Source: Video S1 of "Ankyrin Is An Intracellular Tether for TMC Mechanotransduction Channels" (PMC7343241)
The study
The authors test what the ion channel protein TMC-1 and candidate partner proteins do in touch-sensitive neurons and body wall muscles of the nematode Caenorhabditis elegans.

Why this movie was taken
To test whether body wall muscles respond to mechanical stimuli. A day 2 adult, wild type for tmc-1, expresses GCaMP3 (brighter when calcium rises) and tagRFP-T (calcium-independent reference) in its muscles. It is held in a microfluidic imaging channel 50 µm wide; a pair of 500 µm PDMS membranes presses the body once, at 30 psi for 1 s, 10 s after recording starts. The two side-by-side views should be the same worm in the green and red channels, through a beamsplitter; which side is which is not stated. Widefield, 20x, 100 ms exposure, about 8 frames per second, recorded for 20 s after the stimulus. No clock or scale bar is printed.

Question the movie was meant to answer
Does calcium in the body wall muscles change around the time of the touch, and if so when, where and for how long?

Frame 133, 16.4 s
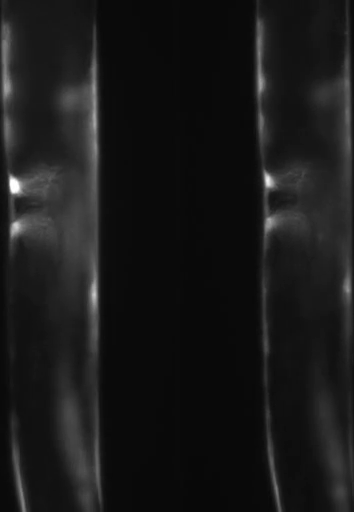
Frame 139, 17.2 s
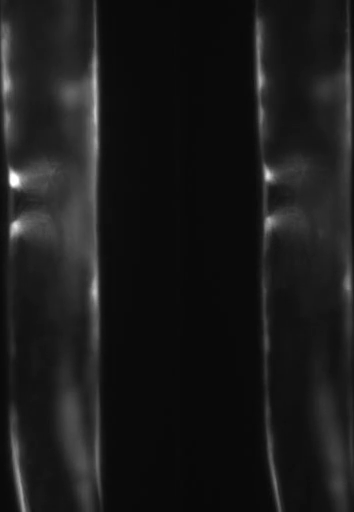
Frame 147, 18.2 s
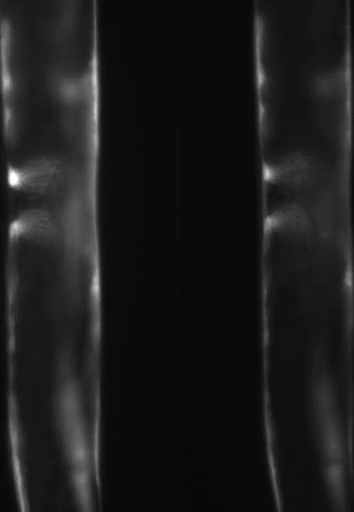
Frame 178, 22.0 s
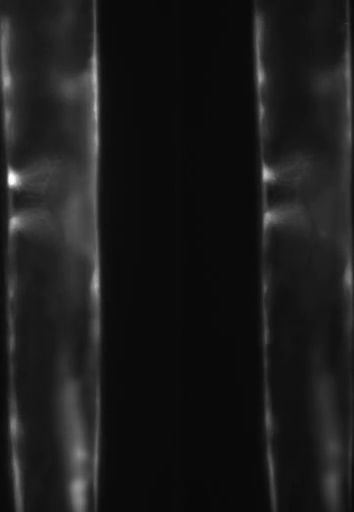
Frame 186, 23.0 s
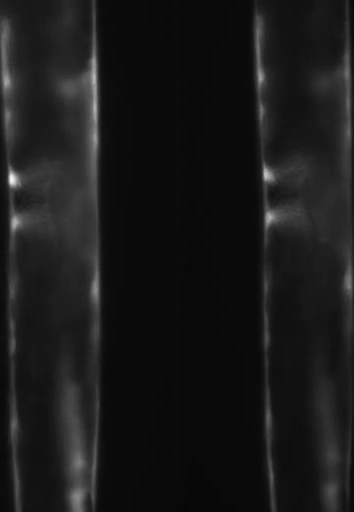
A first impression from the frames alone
Dorsal and ventral muscle stay active together for seconds in place of alternation. Before the press opposed bands traded activity. From about 16.4 s dorsal and ventral GCaMP3 are high together, the dim ventral stretch fills in by about 17.7 s, and both sides later decline together. Harsh touch is reported to co-activate both sides briefly (PMC7986531), but here the overlap lasts several seconds and starts well after release. It could reflect failed reciprocal GABA inhibition, a stiffening state, or muscle that stays excitable after stretch; slow calcium clearance could prolong the overlap.

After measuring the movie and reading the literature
Both body sides contract together after a squeeze
In one worm, about six seconds after a one-second squeeze ended, belly and back muscles that had been taking turns switched on together for about five seconds, and the lower part of the visible body became shorter on both sides and wider; nothing yet shows that the squeeze caused it.

What cannot be tested here comes first: one wild-type worm was filmed, no unpressed wild-type worm is available, and no neurons were imaged. The event is well shown; its cause is not.

Before the press, belly and back muscle took turns. Correlations were negative in 6 of 6 segments, and 0 of 18 bins had both sides above mid-range. The squeeze lasted from about 10.3 to 11.3 s. Alternation survived it in the stretch below the vulva: at about 15 s the dorsal band came on and the ventral band there switched off, with a correlation of -0.97 to -0.98 up to 17.3 s. Other segments were less clearly in antiphase.

Then the ventral band came back on, at 16.6-17.7 s, while the dorsal band stayed on. From about 18 to 23 s nearly all measured rows were high on both sides, and all 18 bins had an overlap of at least 3.5 s. The first reader was right about the overlap, but placed its start about a second too early, and 'decline together' holds only for part of the body.

This is muscle shortening, not only dye. In the calcium-independent channel the lower dorsal and lower ventral edges were both shortest in the same window, whichever reference frames were used, and the body was widest. A simple bend would lengthen one side. The upper ventral stretch, which holds the vulva, did not shorten, so the contraction is local. Slow indicator decay and spread light fail their tests.

The source paper reports a secondary calcium rise 'probably caused by muscle contraction' at the same time, but pools belly and back into one trace. The supplements add no such split. The plausible reading is that this worm's secondary rise includes co-contraction; other worms are unknown.

The mutant movie limits the claim. Overlaps of 2 s or more occurred in 9 of 15 bins after the press but also in 5 of 15 before it, at lower levels. Multi-second overlap therefore does not require a press in the channel, at least in that worm. Vulval muscle was active throughout the overlap in the wild type, and VC neurons can shorten the mid-body (PMC5142809), but this link is inference and the vulval segment itself did not shorten.

Harsh-touch shrinking is known (PMC7986531), immediate and nearly over by 2 s. What is left as new is the delay, the duration and the direct two-sided calcium record. Splitting the authors' existing 11-16 recordings per genotype, plus unpressed worms, would decide it.

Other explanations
1. Slow GCaMP3 decay. Against: ventral rose afresh while dorsal was high; deconvolution at 0.5, 1 and 2 s keeps both high; red-channel shortening. Probability 0.03.
2. Light spread from the dorsal side. Against: dorsal 1.63 with ventral 0.43 at 16-16.7 s. Probability 0.03.
3. A ventral bend rather than co-contraction. Tested: a bend should lengthen the dorsal side, but dorsal also shortens and width grows. The ventral edge is curved in the overlap (quadratic 2.88) while the dorsal outline is nearly straight (-0.08), so some posture change is mixed in. Probability 0.05.
4. Spontaneous behaviour or confinement, not the press. For: mutant overlaps before the press in 5 of 15 bins. Against: 0 of 18 in the wild type before. Probability 0.35 as an alternative to press-evoked; overlaps with the entries below.
5. Muscle excitable after stretch. Against: antiphase persisted in rows 240-400 until 17 s. Probability 0.15.
6. Failed GABA inhibition. Same counter-evidence, not directly testable. Probability 0.12.
7. Defecation posterior contraction. For: shortening is at one end. Against: about 5 s is long for this step (established knowledge, not checked in a paper) and dorsal activation spans the view; which end is posterior is unknown. Probability 0.15.

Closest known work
Nearest: PMC7986531 (opened). Wild-type worms shrink to 94-95% after harsh touch and reach 98-99% by 2 s; longer in GABA mutants; dorsoventral co-activation is inferred from length. Same: co-contraction after touch in intact animals, of similar size (about 5% here in the lower half). New: two-sided muscle calcium showing it, about 6 s after release and about 5 s long, in one worm.
PMC5142809 (opened): optogenetic VC activation shortens the central body; no press, no two-sided muscle calcium.
PMC5575793 (opened passages): parent device; touch neurons, no muscle calcium found.
PMC8369342 (opened): harsh touch inhibits egg laying over hours, which does not favour a touch-evoked egg-laying reading.
PMC4657007 (abstract only): defecation coupled to locomotion.

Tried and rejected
GCaMP3 decay; light spread; pure ventral bend; duplicated frames and background change. Pre-press landmark tracks jumped and were discarded. My own first idea that tmc-1 is dispensable: dropped, because mutant overlaps also occur before the press in 5 of 15 bins. Mutant rows near the vulva excluded as contaminated. Mutant correlation before the press is positive in 2 of 4 segments (0.33, 0.46), so the mutant does not show the same prior alternation. Whole post-press correlation (-0.2 to 0.55) mixes phases and is uninformative. Searches found no further paper on mechanically driven VC activity.

